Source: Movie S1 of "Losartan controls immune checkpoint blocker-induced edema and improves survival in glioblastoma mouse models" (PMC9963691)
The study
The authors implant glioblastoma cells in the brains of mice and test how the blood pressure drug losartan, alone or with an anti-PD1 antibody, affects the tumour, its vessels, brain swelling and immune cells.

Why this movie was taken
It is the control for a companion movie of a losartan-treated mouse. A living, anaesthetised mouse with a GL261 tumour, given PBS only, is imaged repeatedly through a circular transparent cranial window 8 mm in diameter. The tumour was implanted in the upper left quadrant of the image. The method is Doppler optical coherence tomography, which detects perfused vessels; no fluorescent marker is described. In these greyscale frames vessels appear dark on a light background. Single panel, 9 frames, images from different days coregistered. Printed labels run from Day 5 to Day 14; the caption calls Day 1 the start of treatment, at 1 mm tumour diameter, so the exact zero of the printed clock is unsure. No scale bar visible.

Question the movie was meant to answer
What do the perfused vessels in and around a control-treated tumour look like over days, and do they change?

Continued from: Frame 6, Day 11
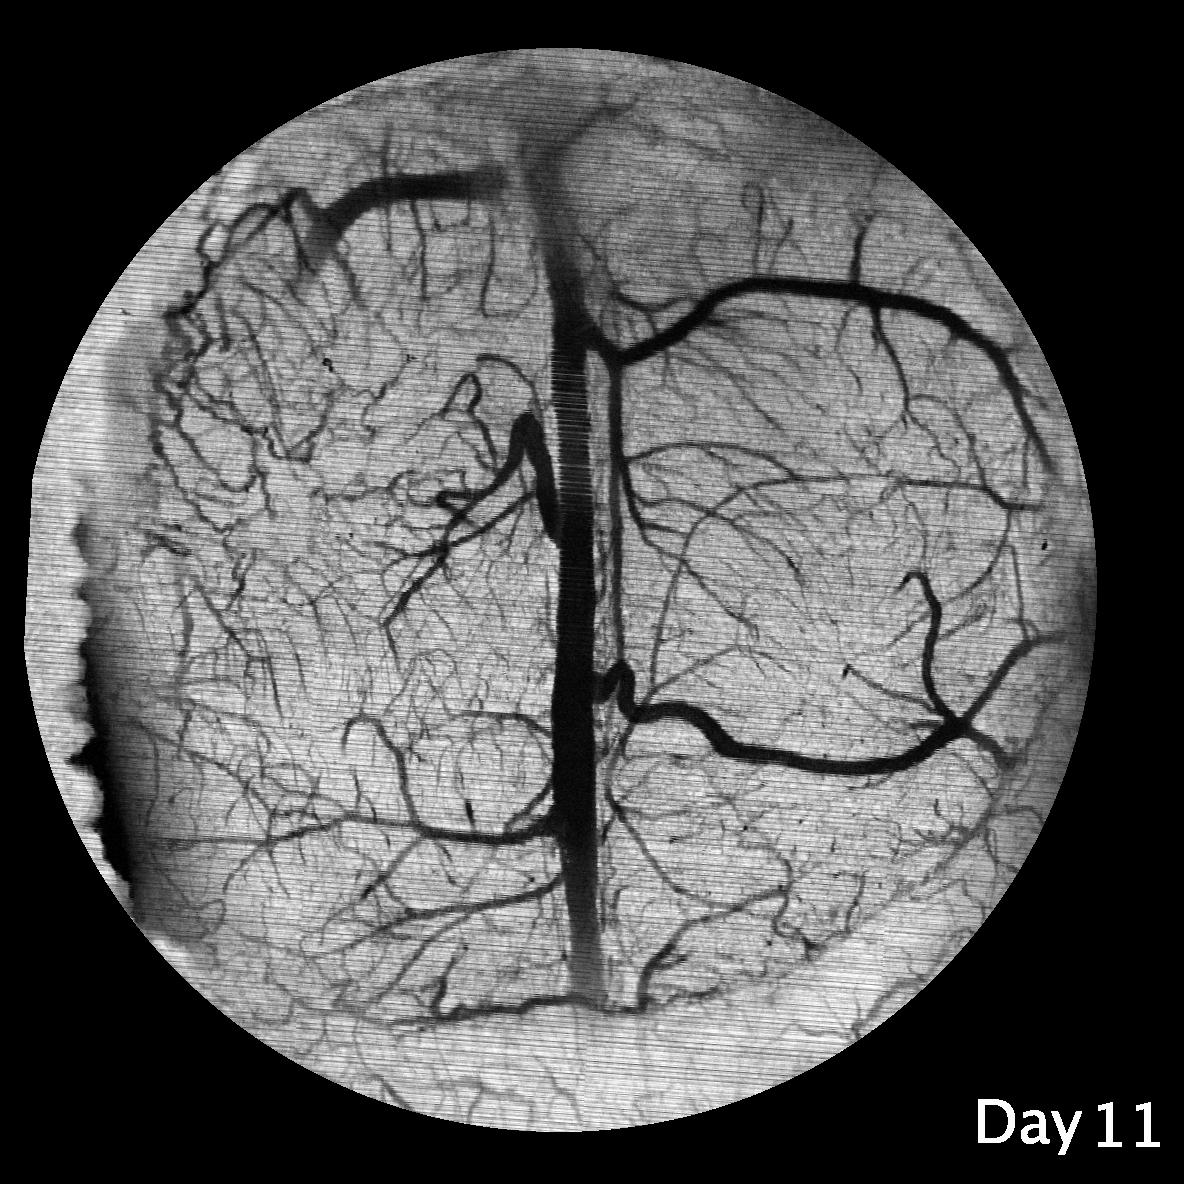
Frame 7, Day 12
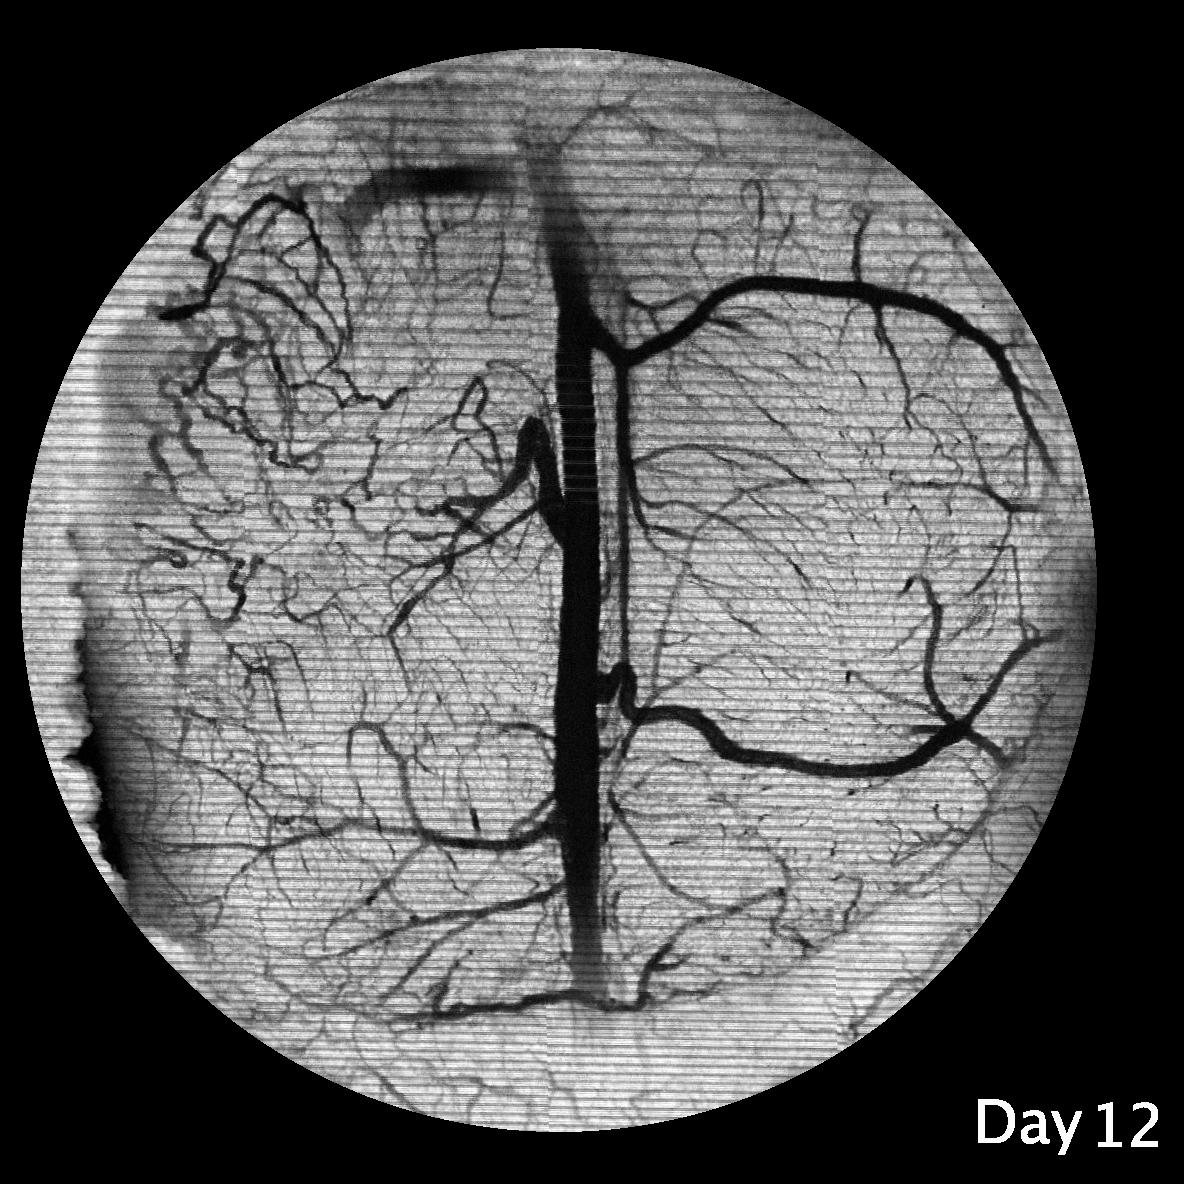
The tumour-bearing hemisphere has lost another 0.3 mm of its large draining vein, and blood is probably being redirected through crooked collaterals. The surviving trunk is now a stub near the sinus with a faded, blurred end and no visible junction with the flank branch, so the outlet I proposed on Day 11 no longer appears open. Displacement below the imaged depth, tumour cover, stalled flow and compression all remain possible.

The flank network has reorganised within a day. Its upper arch no longer joins the trunk; it now continues into a vessel that descends into the quadrant. Inner branches thicken, and angular vessels run toward the midline but fade short of the small loop. The coiled chain below the arch is only faintly linked. Because banding is worse and the reference hemisphere's arcing vessel fades, better detection cannot easily explain the stronger inner branches; VEGF-driven dilation and recruited collaterals could.

The bridging vein's tributary side reaches about 0.15 mm wide and its twisted neighbours thicken, which makes it the likelier remaining outlet, though flow direction is unknown. The small loop itself does not strengthen.

The sinus, bridging vein and loop shift about another 0.05 mm toward the opposite hemisphere while its lateral veins stay put, so mass effect has picked up again.

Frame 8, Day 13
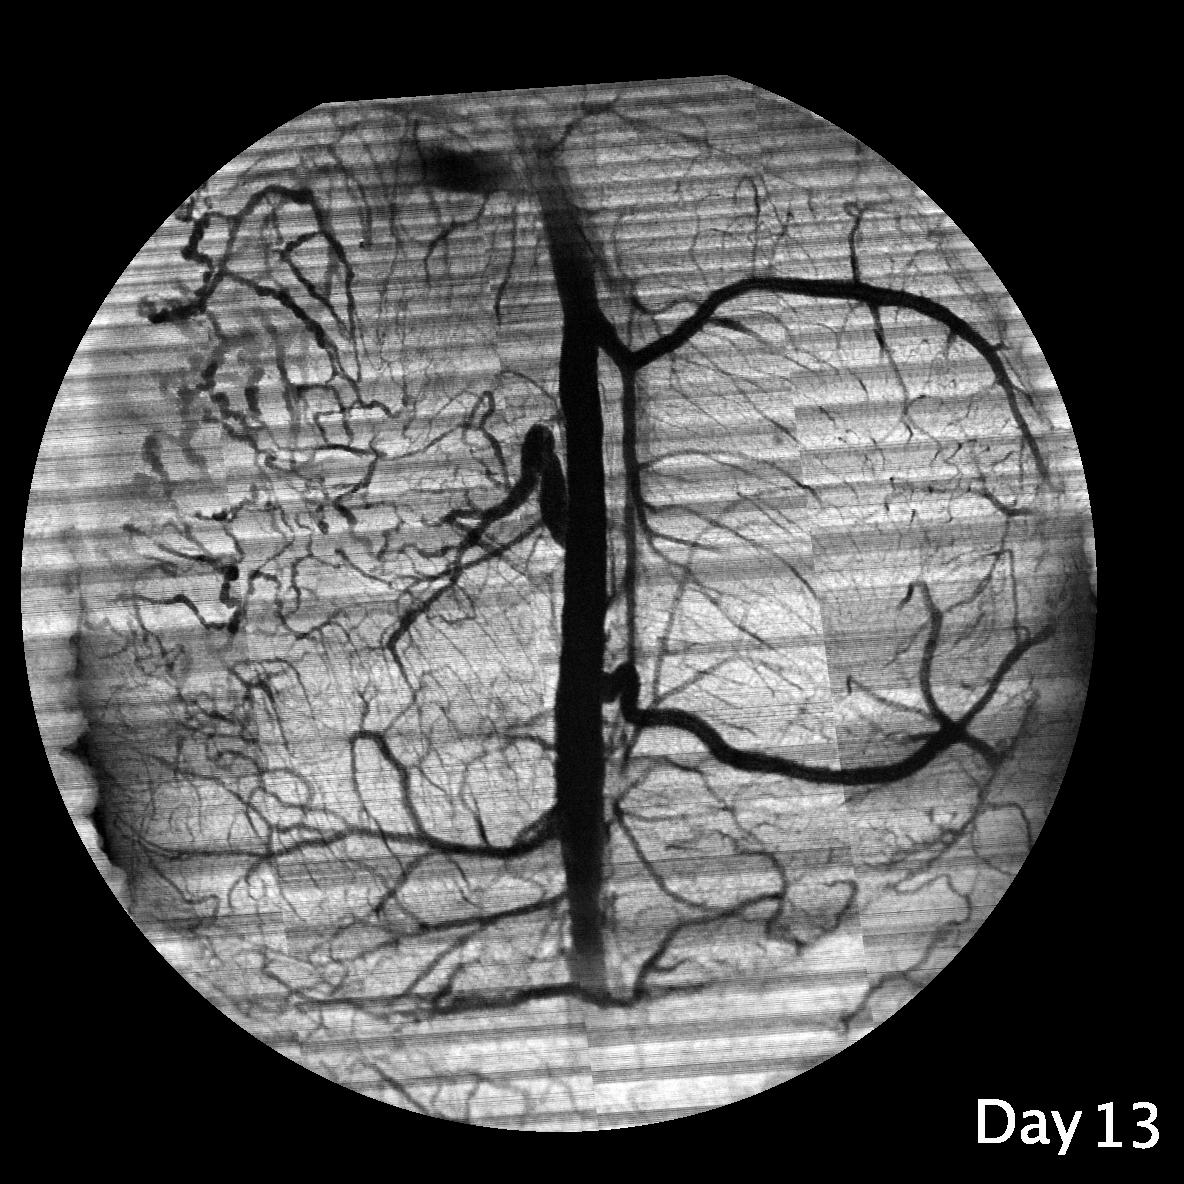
The tumour-bearing hemisphere now seems to lean on the bridging vein as its large draining vein keeps failing. The bridging vein's last limb before the sinus swells within a day from about 0.13 to 0.20 mm, and its tributary side reaches about 0.17 mm, while opposite large veins hold their calibre. More diverted blood, a hindered outlet or VEGF-driven dilation could each distend it. A channel from the flank mesh can now be followed into the stem of the small loop, which drops to the bridging vein. The loop's own sides weaken, but this stem is a plausible new route out.

The large vein's stub by the sinus is shorter by about 0.5 mm and blurred, which fits sinking below the imaged depth, overlying tumour or stalled flow. The flank channels carry a thicker, beaded flow signal. In other mouse gliomas, including GL261, vessels also widen as tumours advance (PMC5709745). The lower chain stays only faintly linked to the upper arch. Fine vessels and rear tributaries sharpen in both hemispheres, so part of the gain is detection or whole-animal flow.

The upper sinus and the vein beside it bow a further 0.03 to 0.04 mm toward the opposite hemisphere, and vessels between the tumour quadrant and the rear move backward. That supports spreading mass effect from tumour growth or oedema, though this session's realignment limits precision.

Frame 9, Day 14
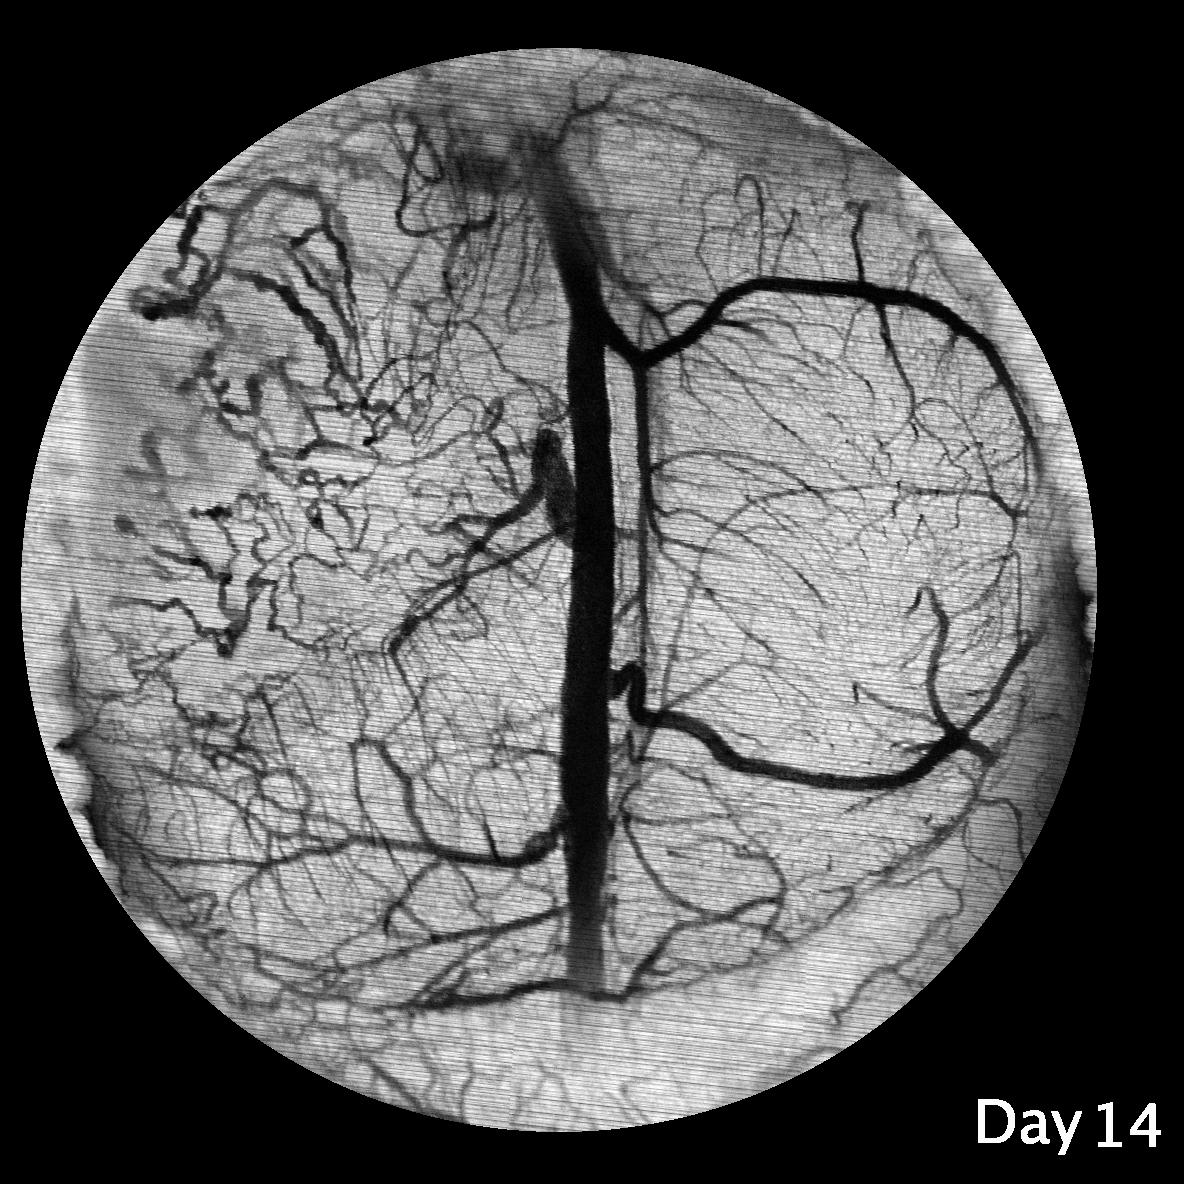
The tumour-bearing hemisphere now has many perfused vessels but failing main drainage. A tangled network extends from the flank toward the midline and links with the small loop's stem, and a looped cluster appears near the sinus, where the large vein's stub has almost gone. Fine vessels also sharpen in the reference hemisphere because motion banding is weaker, so part of this gain is detection; the crooked, tangled pattern stays local and fits VEGF-driven remodelling plus recruited collaterals.

The bridging vein stays distended, but its outlet beside the sinus turns pale and speckled while the sinus keeps its full signal. A wide vein with a weaker Doppler signal suggests slower flow, as if blood were backing up behind a hindered outlet, though a change of depth could look similar. Opposite large veins hold their calibre, so this is not a whole-animal fall in flow. Flank channels blur around poorly perfused patches, perhaps from swelling or depth change.

The sinus beside the tumour quadrant bows further and now lies about 0.25 mm from its Day 5 line, with the loop about 0.5 mm from its Day 5 place, while the rear end of the sinus has not moved sideways. The rear draining vein on the tumour side sits about 0.2 mm further back. This steady, local spreading supports mass effect from tumour growth or oedema, which flow imaging cannot separate.

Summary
The cortex drains through surface veins into the midline sinus, while a growing glioma adds pressure and probably angiogenic signals such as VEGF. At Day 5 both hemispheres are well perfused and the sinus is straight. By Day 8 vessels already diverge around the tumour quadrant, the lateral stretch of its large curving vein has faded, and a winding branch is visible outside it. The fading then advances about 2.3 mm along the vein toward the sinus by Day 14, roughly 0.4 mm a day, leaving almost nothing. Meanwhile the flank branch coils within a dense mesh (Day 10), loses its junction with the vein (Day 12) and thickens (Day 13). From Day 10 the bridging vein widens on its tributary side, its outlet bulges on Day 13 and pales on Day 14. The sinus bows about 0.25 mm toward the opposite hemisphere, whose large veins keep their layout and calibre. Mass effect, diverted flow and VEGF-driven remodelling together would explain this; solid stress from glioblastoma is known to reduce cerebral blood flow (PMC12773780). Doppler shows flow only, so the lost vein may be stalled, covered or too deep to image rather than destroyed.

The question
Yes, perfused vessels around the control tumour change markedly. Ordered branches and a large vein (Day 5) give way to a dense, crooked, uneven network with failing main drainage (Days 10, 12 and 14). The layout of the opposite hemisphere stays largely stable, so the change is mainly local, although weaker motion banding exaggerates fine-vessel gains on some days, especially Day 14. The movie answers clearly that perfusion changes, but only partly why: it cannot separate sprouting from recruited vessels, tumour from oedema, or lost flow from depth. It is one mouse without a visible tumour margin, and it cannot by itself show any losartan effect.

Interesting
1. The large vein loses signal from its lateral end toward the sinus, its bend keeping full width as it fades. This could track tumour growing over or pushing down the vein, or clotting. In the companion losartan mouse, a middle stretch of a large vein fades while both ends stay strong, and is partly restored later, so fading need not mean a dead vein. I am confident of the sequence, not the cause. Labelled tumour cells, structural OCT and histology for thrombus would test it.

2. The bridging vein swells from Day 10 to Day 13, then its outlet pales on Day 14 without narrowing. It may be overloaded by diverted blood and then slowed at a hindered outlet, which would raise upstream pressure and favour oedema. I am confident of the swelling, less of slow flow. Flow speed by two-photon line scans, with a leakage dye, would test it.

3. The diagonal tributary of the bridging vein lengthens toward the rear drainage territory from Day 10 and appears to meet a thin rear branch on Days 13 and 14. Blood may be finding a rear exit. I am fairly sure of the longer flow signal, unsure of a connection. Measuring flow direction, and tracing vessels in cleared tissue, would test it.

